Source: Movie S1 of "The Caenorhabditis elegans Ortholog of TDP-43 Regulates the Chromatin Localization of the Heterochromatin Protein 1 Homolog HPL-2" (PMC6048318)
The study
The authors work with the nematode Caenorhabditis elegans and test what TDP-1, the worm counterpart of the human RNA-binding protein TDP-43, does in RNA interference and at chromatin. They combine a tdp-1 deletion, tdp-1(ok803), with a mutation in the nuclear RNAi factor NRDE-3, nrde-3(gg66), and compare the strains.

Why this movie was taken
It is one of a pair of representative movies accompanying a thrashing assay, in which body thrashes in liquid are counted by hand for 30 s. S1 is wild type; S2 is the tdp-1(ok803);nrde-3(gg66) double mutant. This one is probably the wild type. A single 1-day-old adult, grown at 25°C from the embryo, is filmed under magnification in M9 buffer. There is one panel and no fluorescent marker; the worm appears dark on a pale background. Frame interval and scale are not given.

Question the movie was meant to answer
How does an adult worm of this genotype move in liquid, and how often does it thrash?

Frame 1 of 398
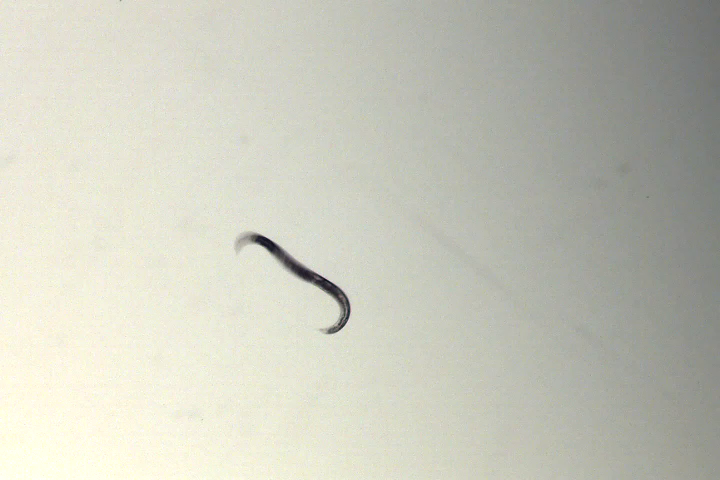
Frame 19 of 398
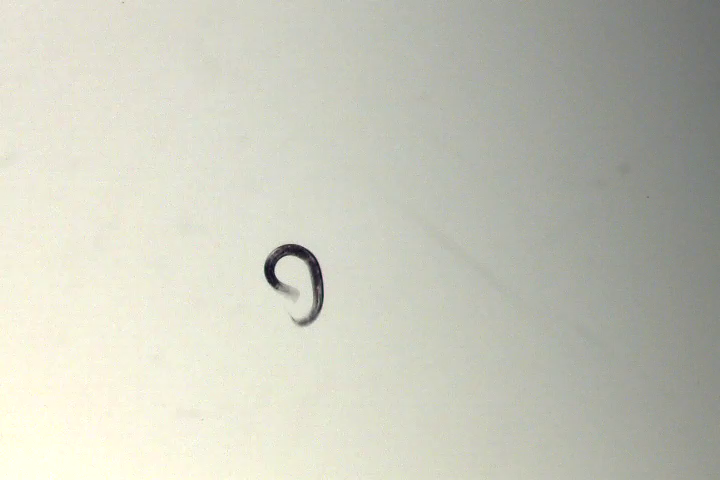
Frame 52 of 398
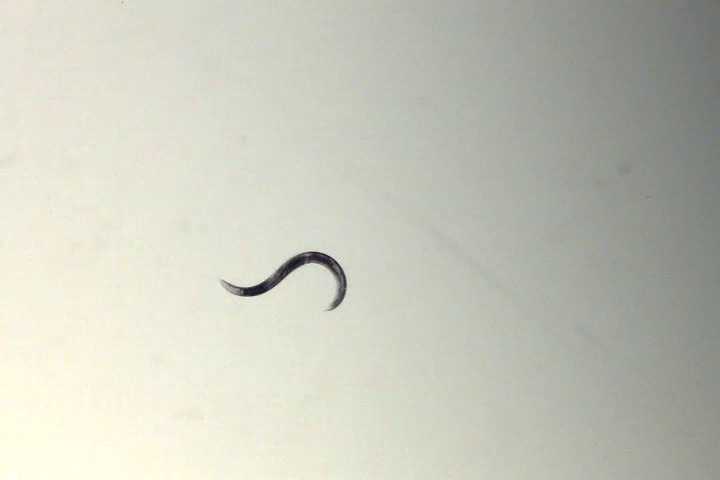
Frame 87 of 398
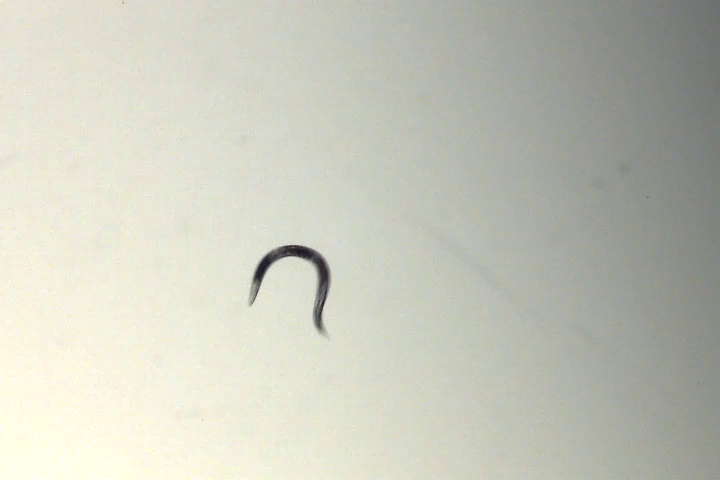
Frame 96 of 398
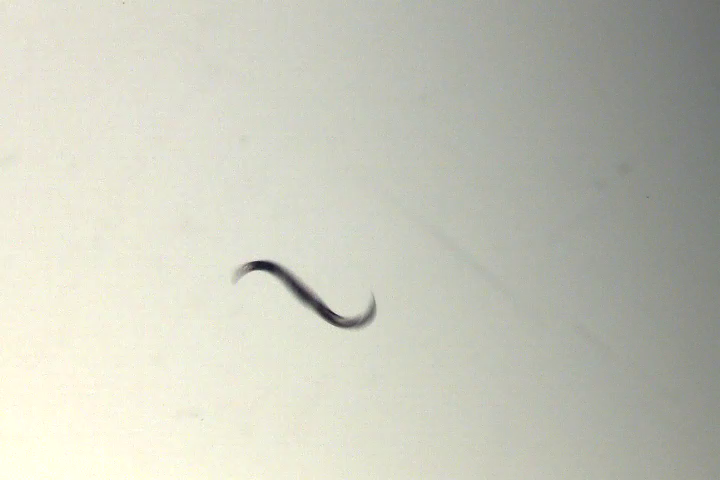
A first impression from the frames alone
Repeated head-led coils all fold to the same body side. Seen: followed from clear head to fine tail, all head-led coils curve in the same sense, as does the head-led C near 341-346. The only comparable bend the other way is tail-led (108-114). Established: omega turns are usually ventral. Inference: these may be repeated ventral turns, a persistent steering bias, or failure to end a head bend on one side. The first coil has no visible preceding reversal and the third follows head-led strokes, so a standard reversal-to-omega sequence does not cover all of them.

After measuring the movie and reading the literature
A slow worm's head-first coils share one side
A slow-swimming worm made all five of its deep head-first bends toward one side of its body, but the study's faster worm leans to one side too, and one-sided deep turns are already known in normal worms.

The observation holds for this one animal. A body model followed from head to tail finds five head-first bends above 200 degrees, and five of five curve the same way: frames 3-43, 160-210, 232-247, 279-316 and 329-351. One bend that deep goes the other way, at 104-119, in the stretch where the wave runs from tail to head. Five of five is a small count, p = 0.06 by a sign test.

A worm can roll in liquid. The internal left-right pattern kept its side in 92% of frames, which verifies the body side for four of the five bends. During coil 279-316 the test was too weak; the frames around it are unchanged.

Untested, and needed for the ventral reading: which side this is. The vulva could not be identified. The proposed neurons, and any cause, are also untested.

The companion movie shows a bias, not a rule. Its faster worm makes 14 of 16 scored deep bends to one side: 12 of 12 in frames 1-283, then two each way later. The opposite bend at 477-485 is real, because both head identity and body side checked out. So leaning to one side is not special to the main movie, though the fast worm does break it.

The movie labels in the brief are probably reversed. Assuming 30 frames per second, the main worm makes 20 cycles in 30 s and the other 36.5; Fig 3E plots about 19 for the double mutant and about 50 for wild type. The second match is poor, and genotype remains an inference.

Deep turns biased to one side are published: omega and delta turns in crawling worms are mostly ventral, and swimming worms are known to curl and to bend asymmetrically. That is my best explanation, at 65%. It does not cover everything. Coils 160-210, 279-316 and 329-351 follow head-led waves, although the first of these comes soon after a reversal stretch.

One test went against my first account. I expected longer coils simply because the main worm is slow. Scaled to each worm's cycle, deep episodes still last 0.76 cycle against 0.33. Against a mutant effect, they are rarer per cycle (0.56 against 1.09), and both worms spend a similar share of time deeply bent (42% against 36%). A defect in ending bends on one side therefore stays open at 20-25%.

The paper reports uncoordinated movement and fewer thrashes, not coils or their side. Coiling with reduced thrashing is reported for human TDP-43 overexpression. What is left as new is a single case. Scoring vulva side and bend duration in many worms of each strain would settle it.

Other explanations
1. Mutant-specific steering bias or late ending of bends on one side (about 25%). For: episodes are longer even after scaling to cycle length, and main has no head-led opposite bend above 200 deg whereas sm7 has two opposite ones of untested wave direction. Against: one animal per strain; genotype inferred; sm7 shares the bias; deep bends are fewer per cycle in main (0.56 against 1.09) and the share of time spent deeply bent is similar.
2. Individual, non-genetic asymmetry (about 8%). For: CeleST scores one-sidedness in individual wild-type swimmers. Against: does not alone explain self-touching coils.
3. Roll, head-tail swap or tracking error (about 2%). Against: clear head visible, roll test. A real swap in sm7 after 159 was found and corrected.
4. Drop flow or surface effects: not tested; same screen sense in both movies fits it, but deep opposite bends occur in both, against it.

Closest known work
Nearest: PMC5030097 (opened, passages): self-touching omega and delta turns are ventrally biased. Same: repeated deep coils to one side. Differs: crawling, normal worms, side known.
PMC4102393 CeleST (opened, passages): swimming worms can bend more to one side and stop and curl into an O or 6. Differs: no tdp-1 strain and no test of curl side in the passages read.
PMC10163325 (opened, passages): human TDP-43 in all neurons gives fewer thrashes and a coiler phenotype. Differs: overexpression; side not given in the passages read.
PMC10157381 (opened, passages): links such coiling to possible cholinergic/GABA defects.
PMC7986531 (opened, passages): nothing on one-sided coils found.
PMC6173582: title and opening only.
Left as new: only the case, a slow swimmer that is probably tdp-1;nrde-3, with body side checked and coils long for its cycle.

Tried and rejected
Vulva assignment: score changed sign between time blocks in main (-22 to +5.9), so ventral/dorsal left open. First fit slid along the pale head and failed near 313-329; replaced by anchored tracking. First sm7 tracking swapped head and tail after 159 and gave false opposite coils; corrected from raw frames. My earlier doubt about the opposite C at sm7 477-485 was wrong: head profile (r 0.98 against 0.75 swapped) and body-side pattern (0.58 against -0.23) support it in 5 of 5 sampled frames, with controls correct in 100% and 91% of 87 frames. My earlier claim that slowness explains episode length was tested and came out against it. The main cycle is irregular (29-74 frames), so its mean is rough.

